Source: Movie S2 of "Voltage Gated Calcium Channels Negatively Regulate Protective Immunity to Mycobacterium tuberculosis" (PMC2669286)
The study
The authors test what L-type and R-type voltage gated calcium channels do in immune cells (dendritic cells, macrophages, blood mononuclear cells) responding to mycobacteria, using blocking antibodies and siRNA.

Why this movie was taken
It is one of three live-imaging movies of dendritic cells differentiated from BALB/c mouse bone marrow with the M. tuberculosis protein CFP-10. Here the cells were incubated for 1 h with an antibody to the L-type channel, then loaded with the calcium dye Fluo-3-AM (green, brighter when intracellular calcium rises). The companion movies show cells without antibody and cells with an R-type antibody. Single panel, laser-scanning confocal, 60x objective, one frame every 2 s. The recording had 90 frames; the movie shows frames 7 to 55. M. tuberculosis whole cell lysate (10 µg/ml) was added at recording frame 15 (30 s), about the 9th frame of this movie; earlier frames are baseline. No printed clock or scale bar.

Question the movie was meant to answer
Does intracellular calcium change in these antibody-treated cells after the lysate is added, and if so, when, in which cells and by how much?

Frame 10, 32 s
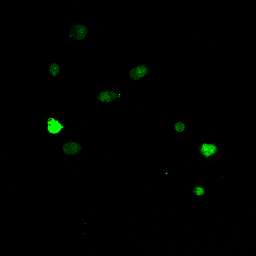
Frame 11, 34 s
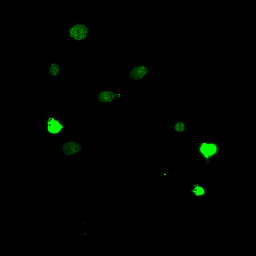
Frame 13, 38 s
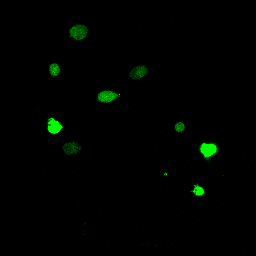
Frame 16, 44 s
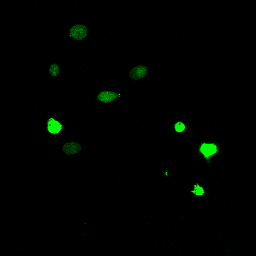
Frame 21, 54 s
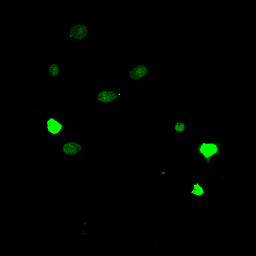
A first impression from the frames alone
Responses split into a latched high-calcium state and full recovery, and resting brightness predicts which. Frames: the three cells brightest before lysate are among the first to rise (32-34 s). They stay clipped to 110 s, about 76-78 s. All five other responders fall back, including the round cell beside the lobed one, which started dim and also reached saturation. No cell shows an intermediate slow decline from saturation within the movie. Inference: this looks like a switch between two calcium states rather than a graded response. It could reflect store depletion with continued entry through non-L-type routes, exhausted pumps, prior activation, or mild injury. Heavier dye loading could produce much of the ranking, because loaded cells clip sooner and hide decline.

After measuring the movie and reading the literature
Three bright cells stay high, others recover
After bacterial lysate was added to antibody-treated dendritic cells, three of nine cells stayed at the display's brightness limit to the end of the movie while five others brightened and recovered; those three were also the brightest beforehand, but an equally bright cell in a sister movie recovered, so brightness alone does not decide it.

What could not be tested comes first. There is one L-type field, with no blocker, viability dye or unclipped signal, so neither cause nor a two-state switch can be settled. And the prediction from resting brightness failed in the one companion movie that could test it.

What is seen: nine dendritic cells, eight of which brighten after lysate. Three (ruffled, lobed, fringed) jump to the display limit within two frames and are still there 76-80 s later, at 2.1-2.8 times their starting signal. Five rise 2-3 fold and fall back, above half-maximum for only 8-14 s. The split is real in this field.

The three are the brightest per pixel beforehand (126, 115, 98; the rest 42-79), p = 0.012 but chosen after looking; by summed intensity they rank 1, 2 and 4. Among the eight responders, resting brightness against half-maximum duration is not significant (rho 0.54, p 0.17). "First to rise" is only partly right: the dimmest cell rises with them.

Could brightness and clipping make the whole effect? I scaled 14 recovering cells from two movies to the lobed cell's resting brightness and clipped them again. None stayed clipped beyond 34 s and none ended more than 19% clipped. The three therefore have longer kinetics. What clipping hides is any slow decline inside the plateau; unclipped rims disagree and are confounded by outline change.

With R-type antibody nine cells respond and nine recover, including one resting at 130, as bright as the lobed cell. There brightness does track how long a cell stays clipped (rho 0.95), as expected from loading or resting signal. Brightness explains ranking, not commitment. Without antibody, none of 33 objects exceeds 1.5 times baseline.

The source paper plots the field mean (Figure S3): sustained with L-type antibody, transient with R-type. My sums have the same shapes. Decomposed, six cells are back at 0.97 of baseline and the three clipped cells carry all the remaining excess (102%, nine segmentation settings). I found no mention of this in the text. Over these frames the lasting mean comes from a minority with truncated amplitude.

Mechanism is inferred. Transients in most cells with prolonged entry in a few fits the paper's bulk calcium-free data, sustained entry in human dendritic cells, and the plateau and recovery classes already described in urothelium. Prior activation or injury of three irregular cells remains open. I rate it a new case of a known kind, useful mainly for reading Figure S3.

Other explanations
1. Heavier dye loading/clipping alone. For: in movie S3, where nothing stays high, resting brightness tracks clip duration (rho 0.95, n = 9), so the ranking can arise from loading or resting signal. Against: the gain-up test on 14 cells; the S3 cell resting at 130 clips only 28 s and ends at 1.10x. Explains ranking, not plateau. 10% as sole cause.
2. Prior activation, mild injury or calcium overload. For: all 3 are the brightest per pixel, look irregular and change outline after the rise; the fringed cell keeps enlarging and shows dark holes; the lobed cell was changing before lysate. Against: signal does not fall, so no gross dye loss; solidity does not separate them. No viability test. 30%.
3. A different cell type or maturity. For: outline; marrow DC cultures are mixed in another study; channel staining in Figure S1 is broad on CFP10-DCs, but its bright tail is also in the control-antibody panel. Against: authors claim 99% DCs for GM-CSF cultures; no marker in the movie. 20%.
4. Local lysate dose or flow. For: lobed and fringed cells are near each other. Against: ruffled cell is across the field, and recovering cells lie beside the ruffled and lobed cells. 5%.
5. Refocusing or frame artefact. Against: neighbours keep baseline shape; no repeated frames. <3%.
Probabilities overlap; 1 to 3 may act together.

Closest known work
Nearest: PMC4387530 (opened): urothelial cells given ATP, replicates of 114-126 cells, fall into slow or absent (21%), peak-plateau (33%) and peak-then-spiking (47%) classes. Same: plateau against return to baseline in one culture under one stimulus. Differs: cell type, stimulus, minutes scale; resting level as predictor not seen in the passages read. What is left as new is only the case: CFP-10 dendritic cells with L-type antibody and lysate, and that a minority carries this movie's lasting mean.
PMC3659124 (opened): human DCs given LPS or TNF-alpha show a transient and a sustained 2-APB-sensitive component, while zymosan's response is reversible. Same: sustained entry in DCs after microbial products. Differs: no split between cells found in the passages read.
PMC5399176 (opened): ATP on LPS-primed macrophages gives a spike then a sustained rise dependent on potassium efflux. Same: two phases in myeloid cells. Differs: stimulus, phases within cells.
PMC6678969 (opened): mouse marrow DC cultures are mixed and only a fraction answer a given agonist. Differs: no lysate or plateau analysis.
PMC3776162 (opened): T-cell model; no relevant passage found.
PMC4411123, PMC4010530, PMC5056721: same subject by abstract, not opened.

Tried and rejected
Clipping as sole cause (gain-up): rejected at matched resting brightness. Scaled further to 200, some cells stay clipped up to 80 s, but then 36-74% of core pixels clip at rest, unlike the real cells. Rim pixels as unclipped decline readout: inconclusive. Outline: solidity of the three 0.93-0.97, others 0.83-0.98, no separation. Early onset as predictor: fails, dimmest cell rises at f11. Summed intensity: ranking weaker (1, 2, 4 of 9). Within the 8 responders, resting brightness against half-max duration is not significant (rho 0.54, p 0.17), though against clip duration it is (rho 0.86). Brightness as predictor across movies: fails in S3. Segmentation dependence of the 102% share: none. Spatial dose: cells interleave.

